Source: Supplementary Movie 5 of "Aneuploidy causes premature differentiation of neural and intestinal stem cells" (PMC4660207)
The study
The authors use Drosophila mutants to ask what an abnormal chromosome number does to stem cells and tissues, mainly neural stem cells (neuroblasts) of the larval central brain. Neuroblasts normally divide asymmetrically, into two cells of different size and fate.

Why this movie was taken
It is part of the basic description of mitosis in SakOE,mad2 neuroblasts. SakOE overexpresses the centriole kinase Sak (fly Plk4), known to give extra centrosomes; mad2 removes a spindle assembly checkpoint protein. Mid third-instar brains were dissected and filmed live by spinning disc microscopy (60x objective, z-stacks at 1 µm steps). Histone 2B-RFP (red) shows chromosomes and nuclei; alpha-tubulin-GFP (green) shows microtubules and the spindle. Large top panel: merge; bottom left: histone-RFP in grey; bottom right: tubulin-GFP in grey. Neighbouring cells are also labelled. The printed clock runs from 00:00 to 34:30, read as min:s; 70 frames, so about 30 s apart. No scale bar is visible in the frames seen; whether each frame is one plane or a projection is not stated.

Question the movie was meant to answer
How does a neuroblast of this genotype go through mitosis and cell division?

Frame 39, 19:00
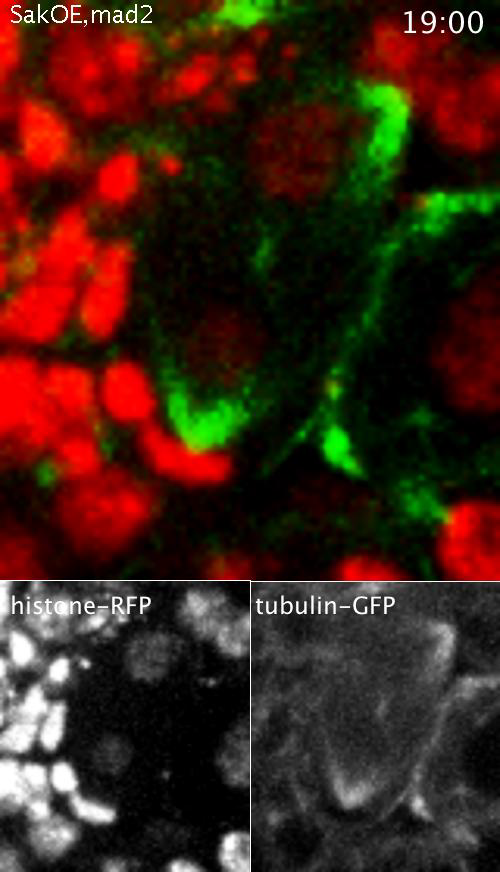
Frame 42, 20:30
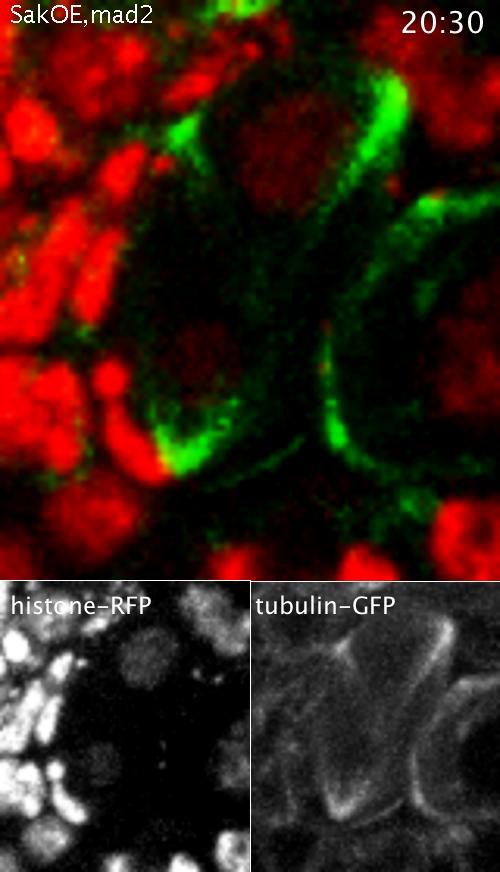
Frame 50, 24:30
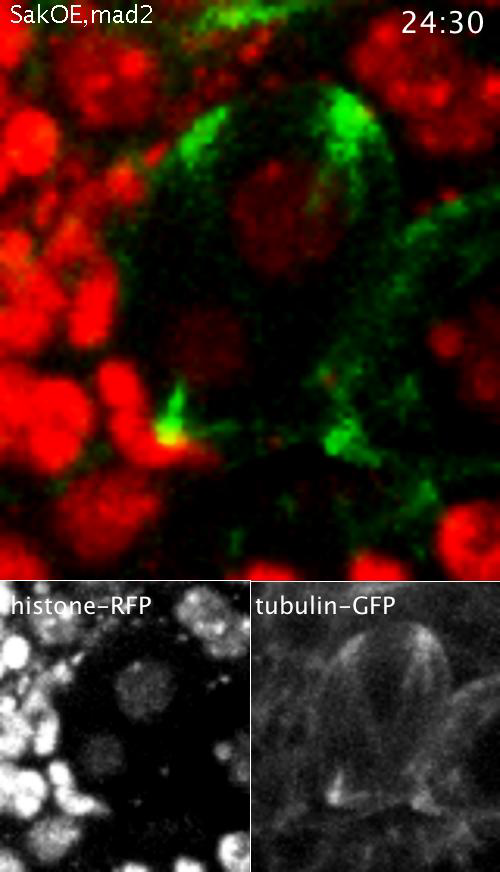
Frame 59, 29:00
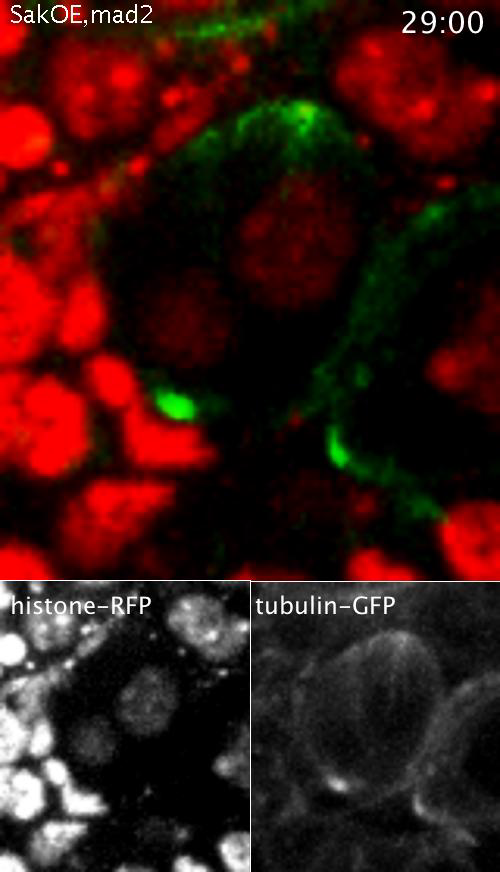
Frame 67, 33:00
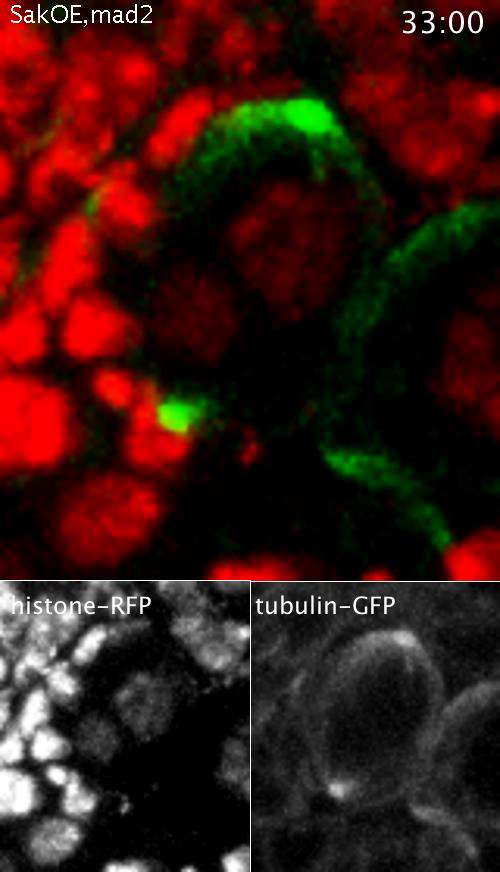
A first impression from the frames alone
The smaller sister nucleus is also the dimmer one, suggesting unequal chromatin shares and not a normal ganglion mother cell nucleus. From 19:00 the nucleus facing the progeny is clearly smaller (about 1.4-fold in diameter by the notes) and has fainter histone than its sister. If both held equal DNA, the smaller one should look denser. A 1.4-fold diameter difference means about 2.7-fold in volume if both are spheres cut at mid-level, so lower brightness on top would make the histone difference larger still. Fly neuroblast siblings are known to differ in nuclear size, so polarity could explain size alone. It explains low density less well. This nucleus also looks unlike the small, very bright progeny nuclei beside it. Focal depth and slow import of new tagged histone remain alternatives.

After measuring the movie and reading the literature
Two unequal nuclei in one undivided fly neuroblast
In the one cell filmed, a fly neural stem cell with extra centrosomes fails to split in two and keeps a larger and a smaller nucleus; the smaller one looks fainter at first, but the movie cannot show whether it holds less DNA.

The deciding test, integrated histone or DNA through each nucleus, cannot be run on this file. It shows one cell in what behaves as one plane.

What is seen: two unequal nuclei in one rounded tubulin outline. They approach from 117 to about 60 px apart. The source paper presents this very cell as failed cytokinesis: the legend says 'Cell presenting a cytokinesis defect', and Fig. 1f encloses both nuclei in one outline. No separate ganglion mother cell was formed, so the first reader's comparison falls away. A tubulin peak between the nuclei persists to frame 57 and is lost later; without a membrane marker I cannot test the boundary directly.

The size difference holds: the large nucleus is 1.38 times wider (median, frames 39-64). The brightness difference is weaker. The small nucleus is dimmer in 26 of 26 frames, but the ratio climbs from 0.66 (frames 39-48) to 0.89 (frames 55-64) and reverses in 3 of 3 frames 65-67, as the scene changes. Both chromatin masses almost vanish at anaphase exit, so the plane misses chromatin. An off-centre cut through a small growing nucleus could give much of the early dimness. Black clipping exaggerates it.

Does the small nucleus hold less DNA? Volume times density implies 5.3-fold inequality early and about 2.9-fold later, but also 2.3-4.8-fold in the wild-type pair, which should be equal. The method is unreliable. Against my caution, the early value exceeds all three comparison movies, SakOE gives a sensible 1.0 early, and my wild-type mask limit may inflate that control.

Part of the first argument survives. In 3 of 3 measurable pairs elsewhere, all from divided cells, the smaller nucleus is brighter, by 1.2 to 2.9 times. Roubinet and colleagues report that the small nucleus packs equal DNA more densely, also after late cytokinesis failure. Here it is not denser in 29 of 32 frames. Mis-segregation is common in this genotype, so unequal shares are plausible.

The same paper offers an ordinary cause for size: late furrow failure leaves a large and a small nucleus with equal DNA; preventing the furrow gives equal nuclei. I saw no clear furrow but did not measure one.

Commitment: failed cytokinesis with two unequal nuclei, about 0.93, already displayed by the authors but unmeasured in what I read. Unequal chromatin, about 0.4, undecidable here. The only new part is an untested density relation in one cell. Interest is low.

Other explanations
1) Unequal chromatin shares (about 0.4; compatible with plane effects). For: the genotype mis-segregates (lagging chromosomes 26%, multipolar 27%, FISH aneuploidy 19%); the lower mass is the smaller in plane at frames 26-27; diameter cubed times density implies large/small 5.3, 3.0 and 2.9 at 5-9, 9-14 and 14-20 min after anaphase. Against: the same arithmetic gives 2.3, 4.5 and 4.8 for WT and 2.2 and 3.2 for Movie 4, where about 1 is expected for WT. Mixed: SakOE gives 1.0, 1.6 and 2.1, so the method is near correct there early; and my WT small-nucleus mask was limited to 17 px radius to avoid bright neighbours, which may inflate the WT values (not re-run, no calls left). The arithmetic is unreliable, not a proof of equality. 2) A normal ganglion mother cell nucleus (<0.05): both nuclei appear to share one cell. 3) Slow histone import (about 0.2 as contributor): the fading difference fits; untested. 4) More chromatin or a third nucleus out of plane (about 0.15): several tubulin foci, none seen in plane; Fig. 1f calls it bipolar. 5) Display artefact alone (<0.1): clipping exaggerates brightness contrast but not the size difference.

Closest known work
Nearest: PMC8491657 (opened; Roubinet 2021). Same: neuroblasts that fail cytokinesis late hold one large and one small nucleus; preventing furrow initiation gives equal ones. Different: drugs or plating rather than SakOE,mad2; there DNA (DAPI total) is about equal (1.074 +/- 0.12, n=10 binucleate cells) and the packing difference persists, while here the small nucleus is not denser in 29 of 32 frames. What is left as new is only that density relation, in 1 cell and untested by DNA measurement. PMC4660207 (source, opened): the same cell shown as a cytokinesis defect. PMC13672370 (passages opened): cytokinesis failure yields binucleate cells; the passages did not address unequal sister nuclei. PMC9485224 (not opened; abstract only): neuroblast-ganglion mother cell fusions; different origin.

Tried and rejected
Diameter cubed times density as a measure of chromatin share: rejected as unreliable (WT 2.3-4.8, Movie 4 2.2-3.2, SakOE 1.0-2.1), with the WT mask limit as a caveat. In-plane histone at anaphase as a share measure: rejected because both masses leave the plane. Saturation: not present in the nuclei. Bleaching: not tested directly, but it would not by itself make a difference between neighbours fade and then reverse. Tubulin line profile for a dividing membrane: inconclusive; a peak is present in frames 36-57 and lost later, the channel dims, and there is no membrane marker. Furrow ingression was judged by eye, not measured. Seven literature searches gave no closer paper than PMC8491657.

